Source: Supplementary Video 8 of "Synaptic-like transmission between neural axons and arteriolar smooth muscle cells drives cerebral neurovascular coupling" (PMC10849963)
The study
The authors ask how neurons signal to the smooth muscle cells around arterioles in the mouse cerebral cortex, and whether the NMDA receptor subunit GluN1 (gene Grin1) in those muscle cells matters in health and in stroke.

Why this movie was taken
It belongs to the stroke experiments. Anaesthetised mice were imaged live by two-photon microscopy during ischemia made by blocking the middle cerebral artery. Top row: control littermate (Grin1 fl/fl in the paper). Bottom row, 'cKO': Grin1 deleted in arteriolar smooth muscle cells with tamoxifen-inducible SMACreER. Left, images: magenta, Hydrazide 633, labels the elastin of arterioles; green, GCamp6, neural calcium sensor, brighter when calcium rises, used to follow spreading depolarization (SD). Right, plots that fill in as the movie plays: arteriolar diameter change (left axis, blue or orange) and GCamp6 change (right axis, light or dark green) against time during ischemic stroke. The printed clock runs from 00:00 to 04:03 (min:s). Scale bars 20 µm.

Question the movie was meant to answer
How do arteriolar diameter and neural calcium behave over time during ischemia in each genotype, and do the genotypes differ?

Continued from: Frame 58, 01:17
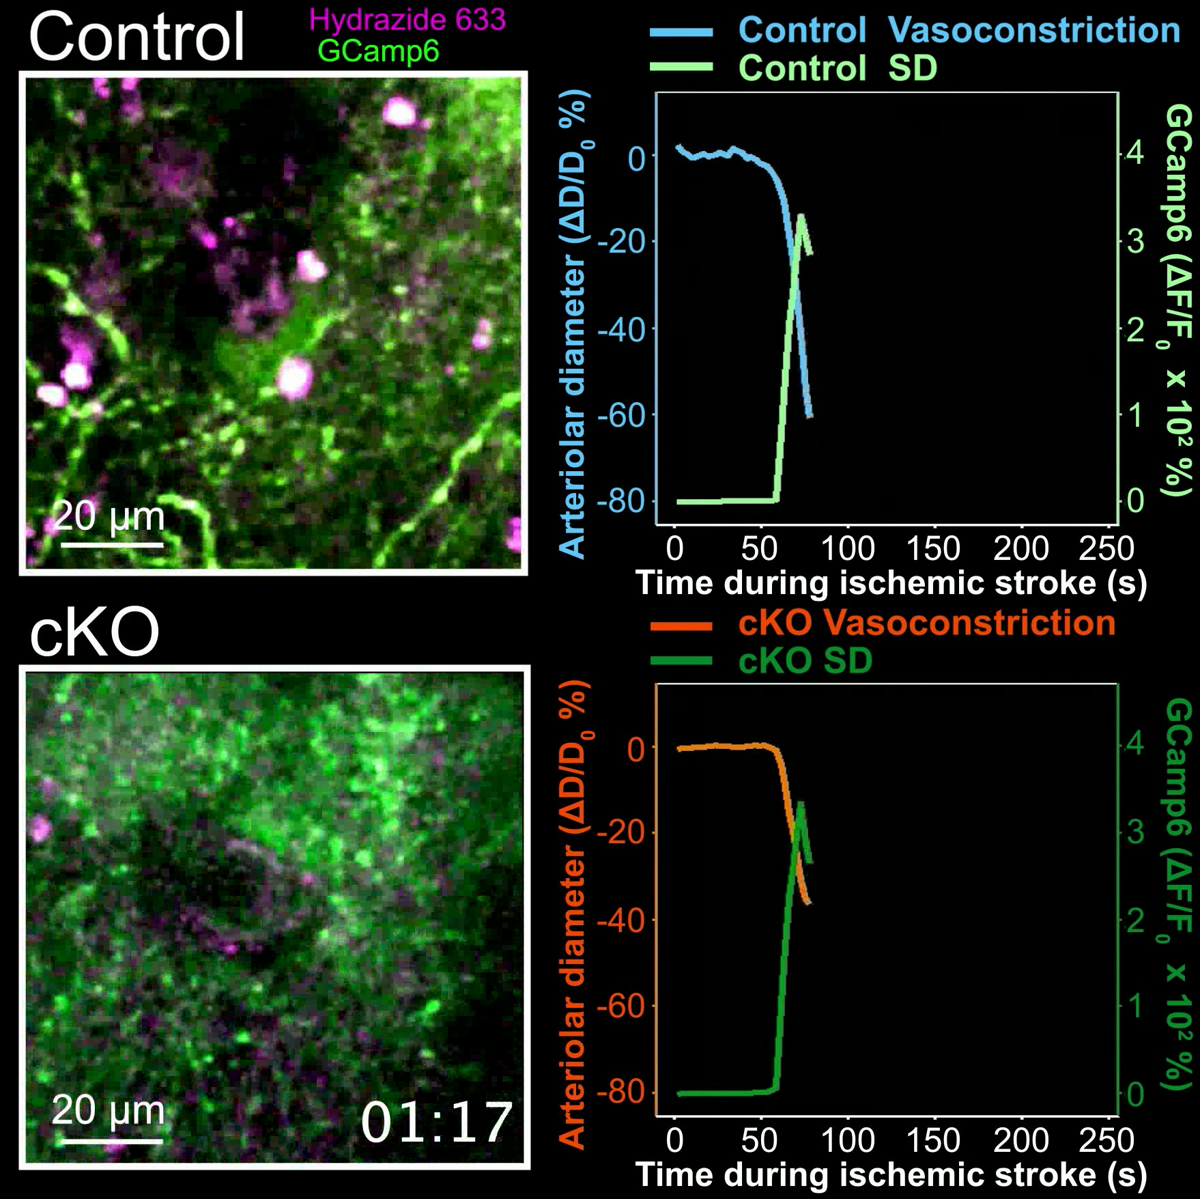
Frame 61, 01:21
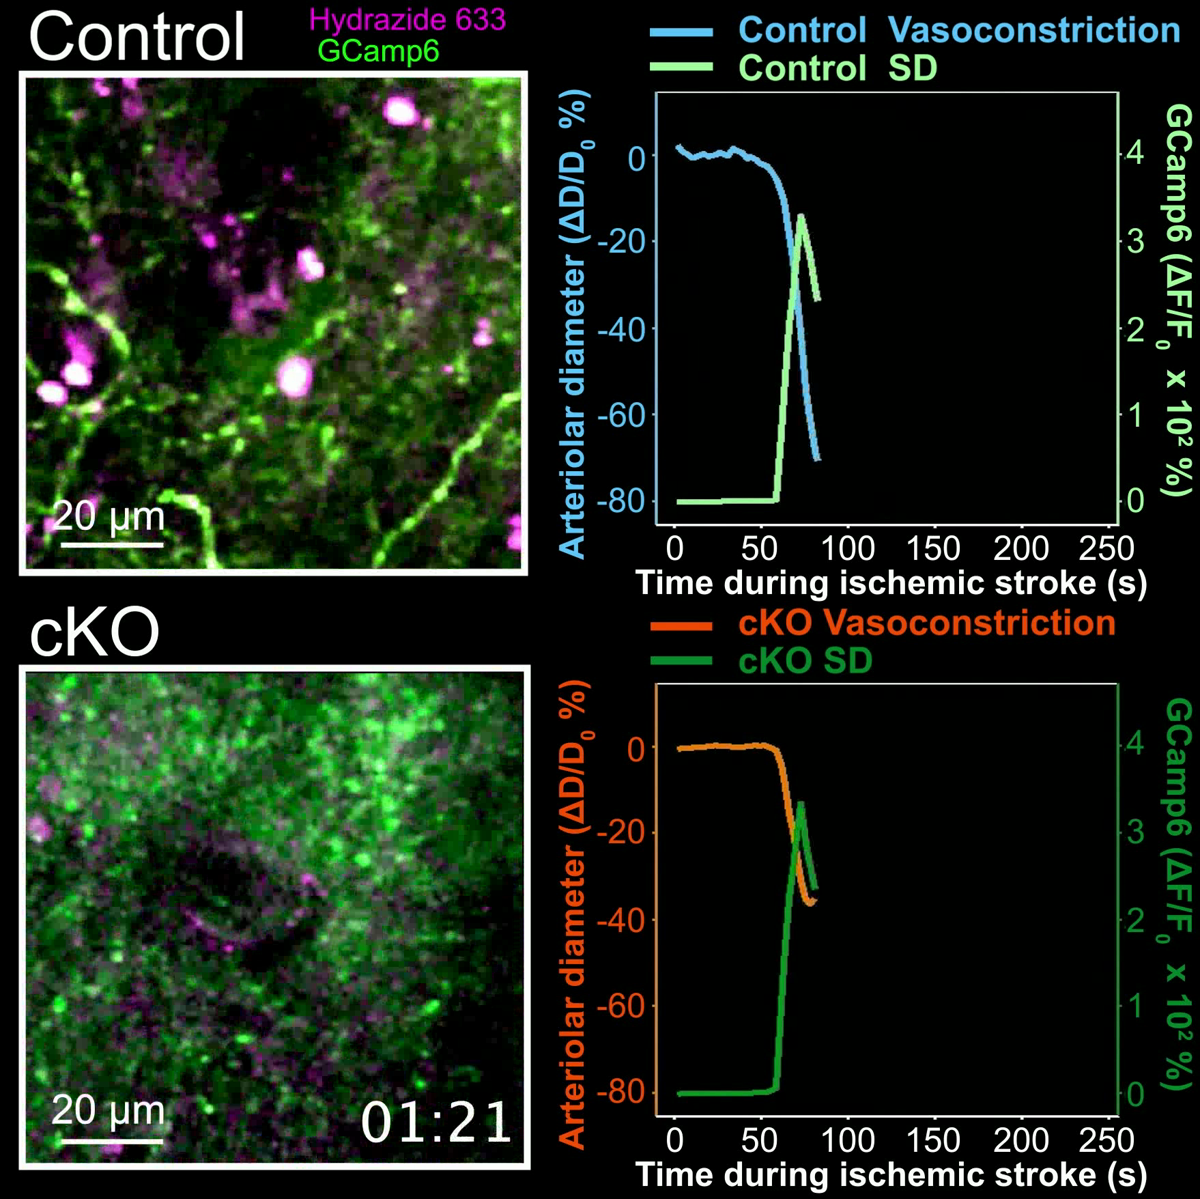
Smooth muscle without GluN1 has stopped contracting, while control muscle keeps closing its arteriole. The cKO diameter bottoms near −36% and edges back to about −35%, too little to call dilation. Control falls another 10 points to roughly −70%, more slowly than before, so the gap reaches about 35 points. In cKO, the drive shared by both genotypes has apparently come into balance with relaxing forces, such as potassium efflux from muscle and wall recoil. In control, glutamate on muscle GluN1 may sustain calcium entry. In many NMDA receptors depolarization relieves magnesium block, which could let this contribution grow once a muscle cell has been depolarized by other means.

Control elastin tightens only slightly more, from about 8.5 to 7.5 µm across its small loop, while cKO elastin outlines an open, oval lumen. The bright crescent outside the control wall fades faster than the neuropil beyond it.

Neural GCamp6 falls to about 235% in both, and the neuropil dims. Nearly matched neural decay argues that the divergence arises in the vessel wall, where control constriction deepens a little despite falling neural calcium.

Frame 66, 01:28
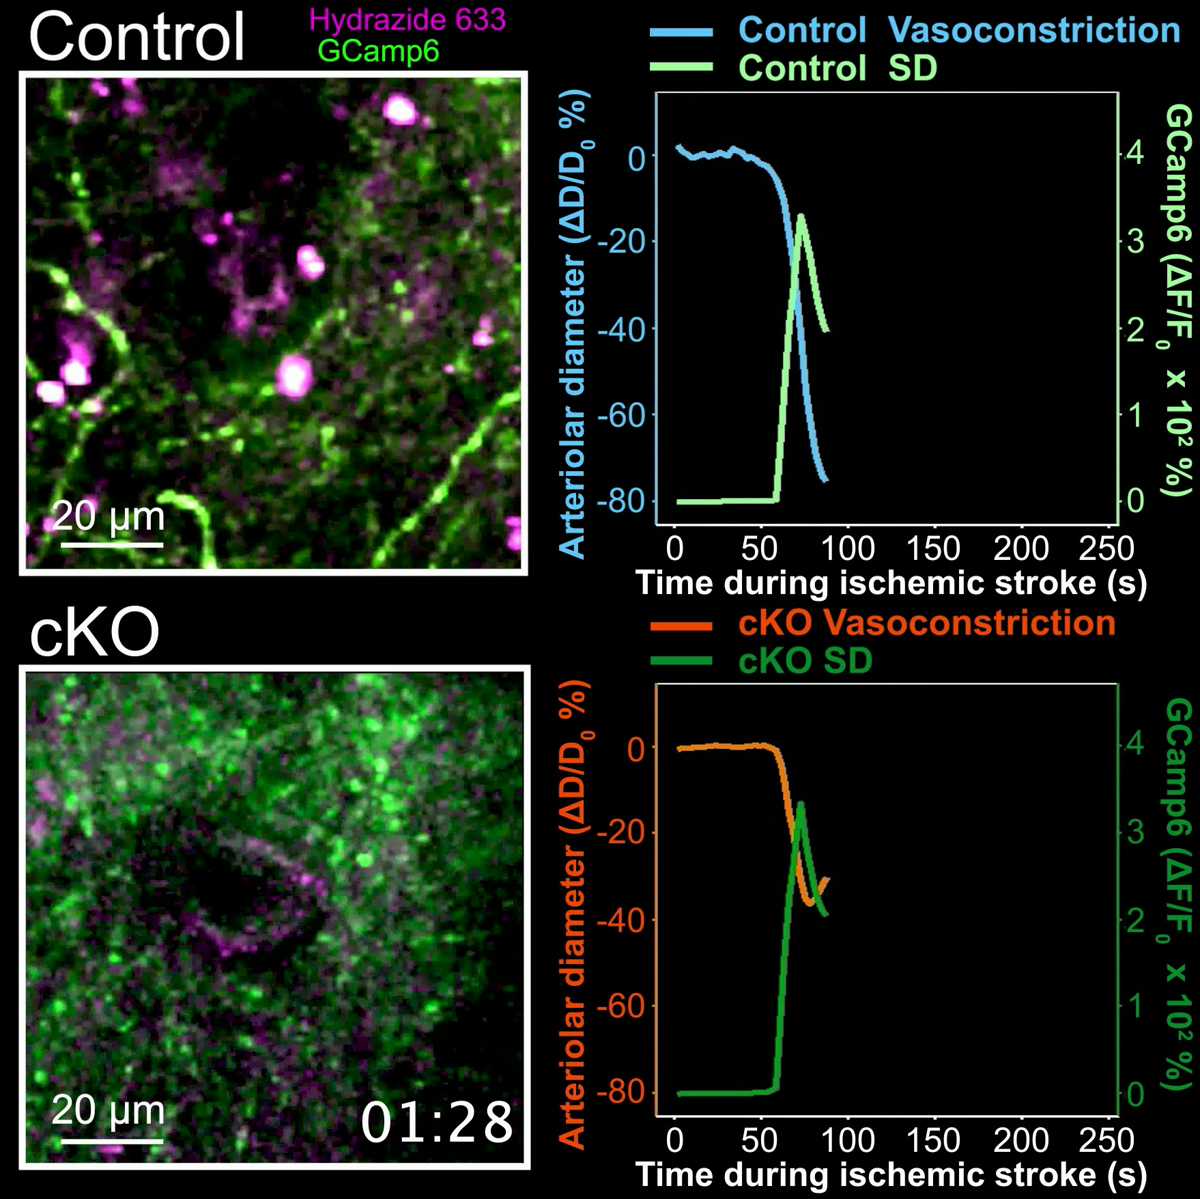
Smooth muscle without GluN1 has begun to relax, while control muscle holds its arteriole nearly shut. The cKO diameter recovers from its low near −36% to about −30%, so the slight upturn at 01:21 was the start of true dilation. Its elastin supports this, widening from about 14 to 16.5 µm around a dark lumen. Control falls another 5 points in its trace to roughly −75%, but its elastin loop tightens no further, staying near 8 µm. The gap reaches about 45 points, and by the same radius estimate conductance would be about 24% of baseline in cKO but only 0.4% in control.

The GCamp6-bright crescent outside the control wall is giving way to a dark gap while the wall stays shut: it has lost about 70% of its signal since 01:17, against about 20–30% in neuropil nearby. Fluid entering the perivascular space could do this; in rodent ischemia, constriction after SD has been proposed to enlarge that space and draw in cerebrospinal fluid (PMC11163777). A focus shift is also possible.

Neural GCamp6 decays almost equally, to about 200% in both, so cKO muscle relaxes while neurons remain calcium-loaded. Falling potassium, or dilators such as adenosine and acid, could drive that; in control, glutamate acting through muscle GluN1 may override it.

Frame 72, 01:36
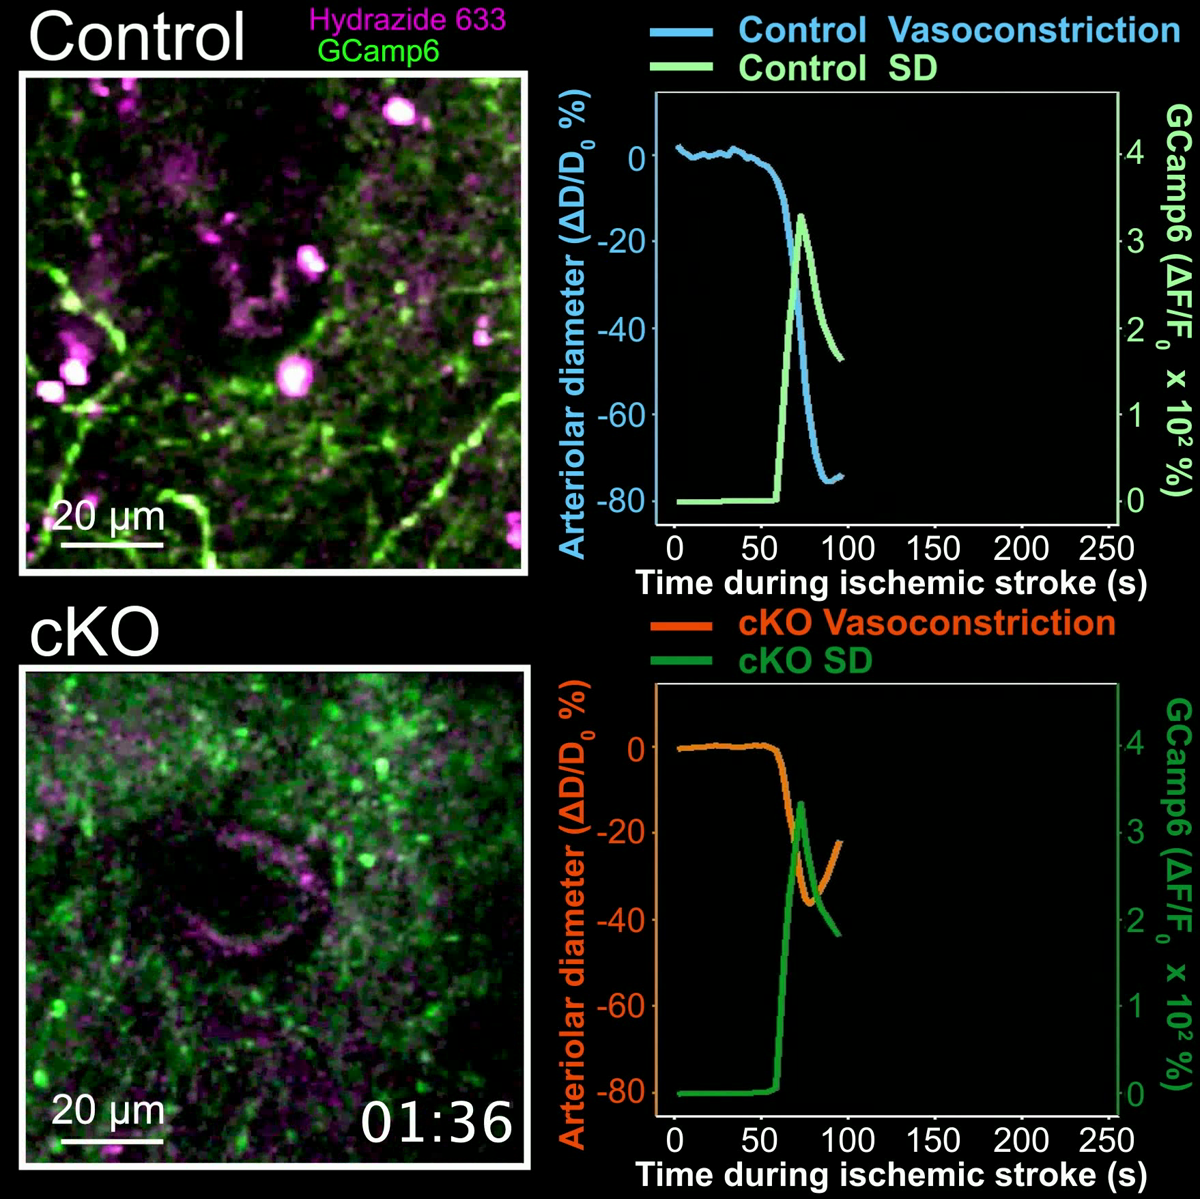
Smooth muscle without GluN1 is relaxing steadily, while control muscle has reached its tightest point and holds there. The cKO diameter recovers from about −30% to −22%, and its elastin arc becomes smoother and bounds a wider, cleaner lumen, as expected when pressure unfolds a wall whose muscle is letting go. Control bottoms near −76% around 01:30 and returns only to about −74%, its elastin still a small loop about 8 µm across. The gap is now about 52 points; on the same radius estimate, conductance is near 37% of baseline in cKO and 0.5% in control.

The control plateau could mean the folded wall has reached a mechanical limit, but a balance between fading and persistent constrictor drive would look the same. A dark gap about 6 µm wide now separates the control elastin from the neuropil, where the bright crescent had been, probably perivascular space.

Neural GCamp6 falls to about 165% in control and 180% in cKO. The cKO arteriole therefore dilates beside neurons that retain at least as much calcium, so faster neural recovery cannot explain its relaxation. This favours a difference within the muscle, probably the loss of sustained GluN1-dependent calcium entry.

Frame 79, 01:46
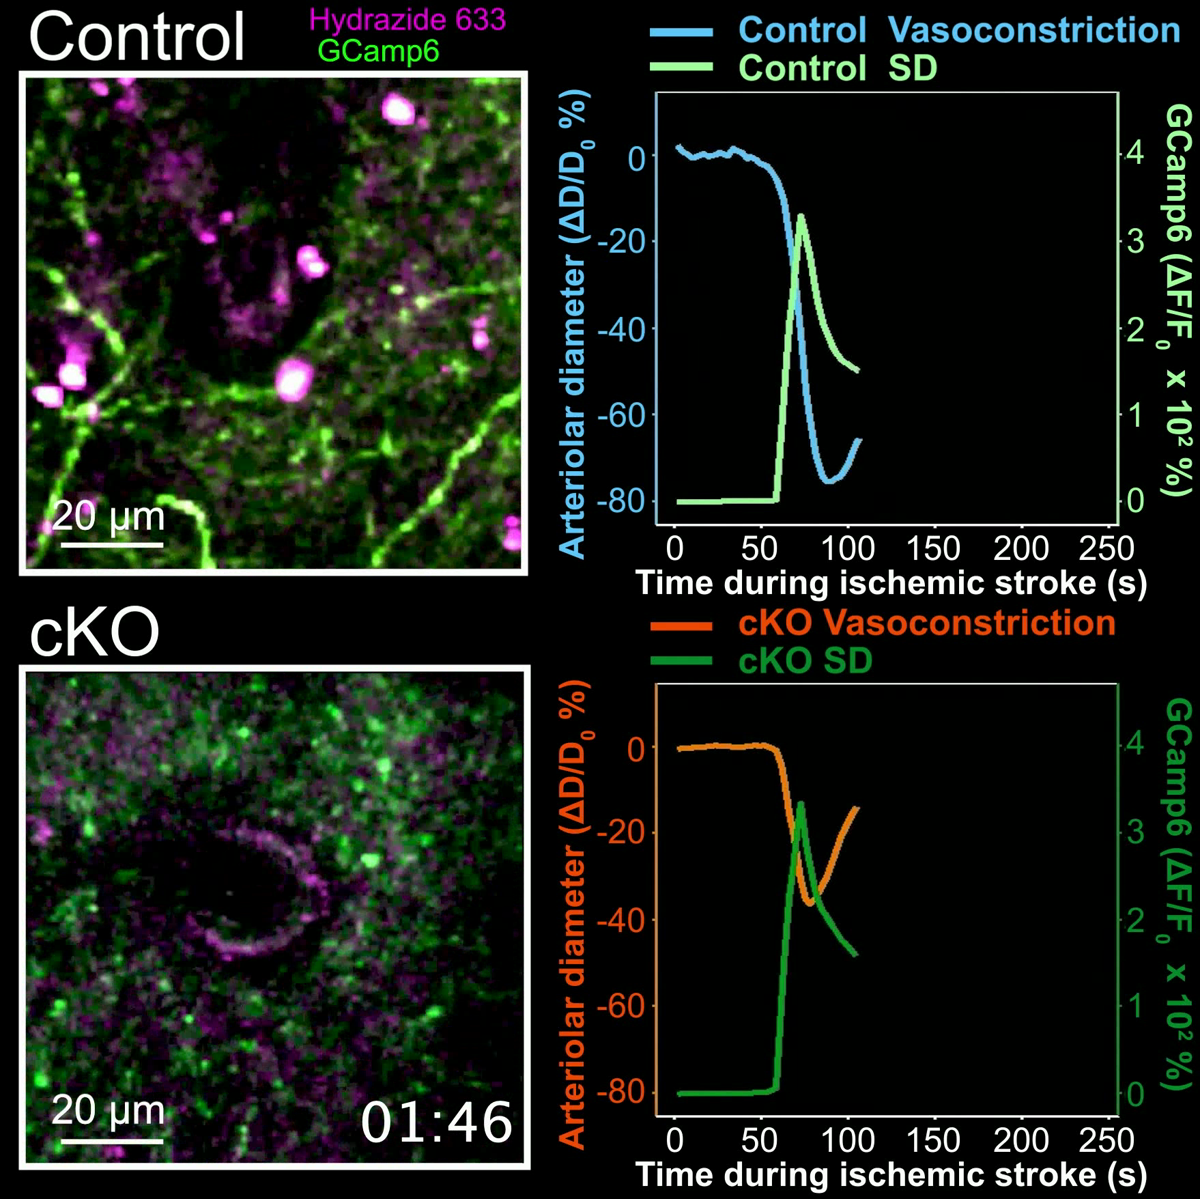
Control smooth muscle has now begun to relax too, about 10 s after cKO muscle turned. Control diameter rises from about −74% to −66%, most of it in the second half of the interval, and its elastin loop loosens into a paler outline around a small dark centre, consistent with the lumen starting to reopen. The plateau I described at 01:36 was thus a brief turning point.

The cKO arteriole keeps widening at a similar pace, from about −21% to −14%, behind a smooth elastin arc, so the gap stays near 52 points. Similar relaxation rates suggest a process common to both, perhaps potassium clearance or metabolic dilators, with muscle GluN1 mainly deepening and prolonging the constriction before it. By the radius estimate, conductance is still only about 1% of baseline in control, against 55% in cKO.

Neural GCamp6 decays more slowly, to about 150% in control and 160% in cKO, so both vessels dilate beside neurons that have not fully recovered.

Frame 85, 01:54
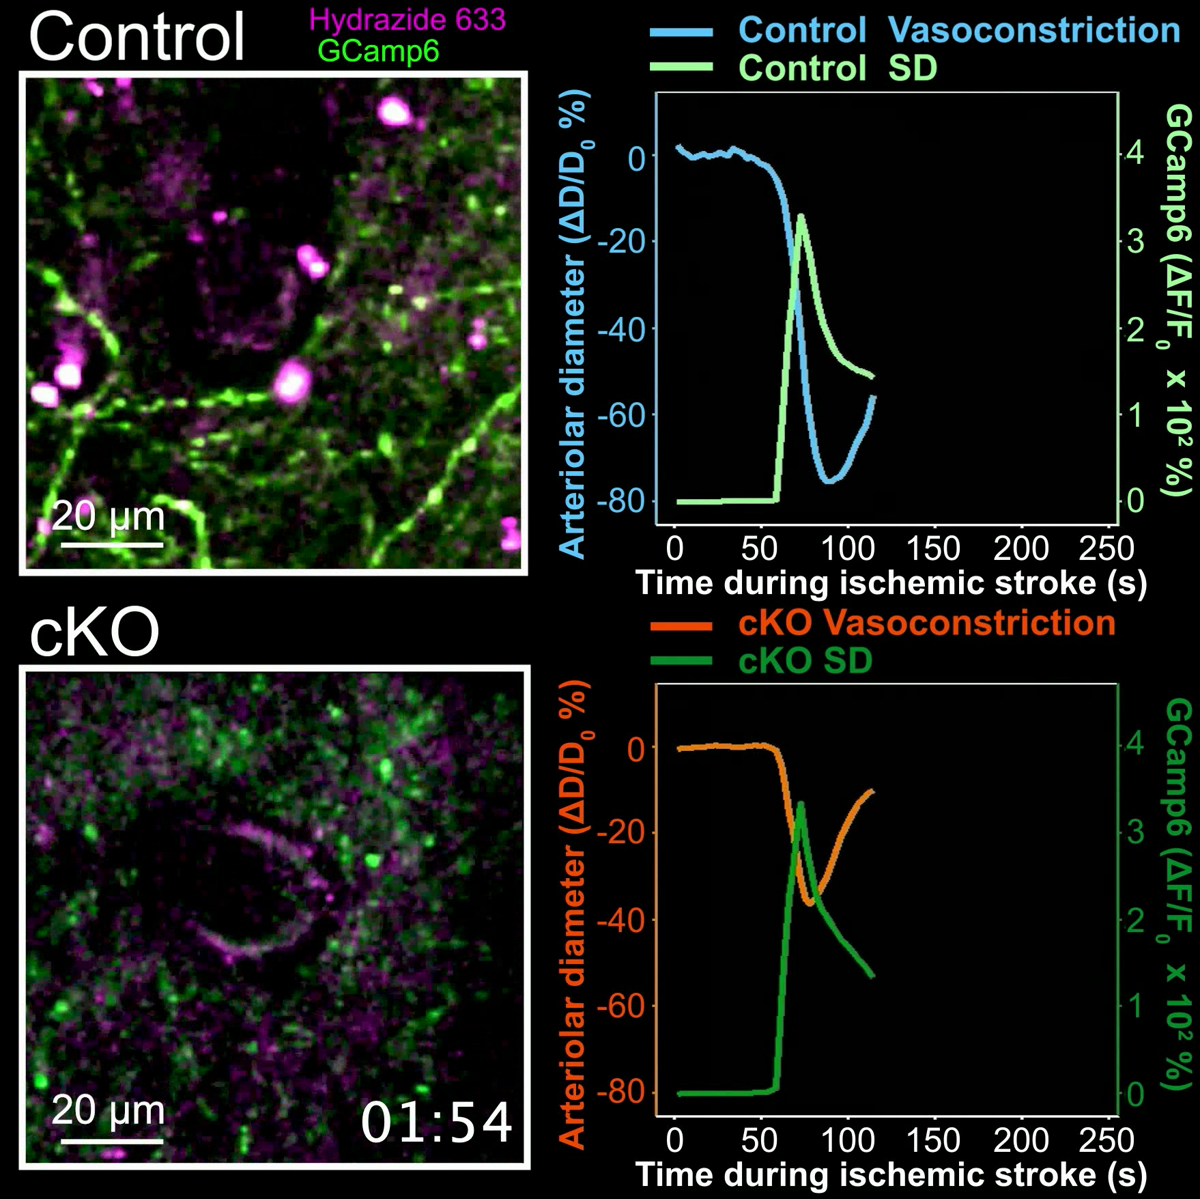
Control smooth muscle is now relaxing faster than cKO muscle, so the genotype gap narrows for the first time, from about 52 to 46 points. Control diameter rises from about −66% to −56%, and its elastin spreads from a tight loop into a wider, fainter U, as expected when returning lumen pressure unfolds the wall. The cKO diameter gains only about 4 points, to −10%, probably because little constriction is left to undo; its elastin remains a broad open arc. The matched rates I noted at 01:46 did not last, so they were weak evidence for a common relaxing process. By the radius estimate, conductance is near 4% of baseline in control and 65% in cKO.

Neural calcium now diverges too: cKO GCamp6 falls from about 160% to 133%, while control slips only to about 143%. Better flow in cKO may be fuelling calcium pumps, a guess that fits the order, since the vessels diverged first.

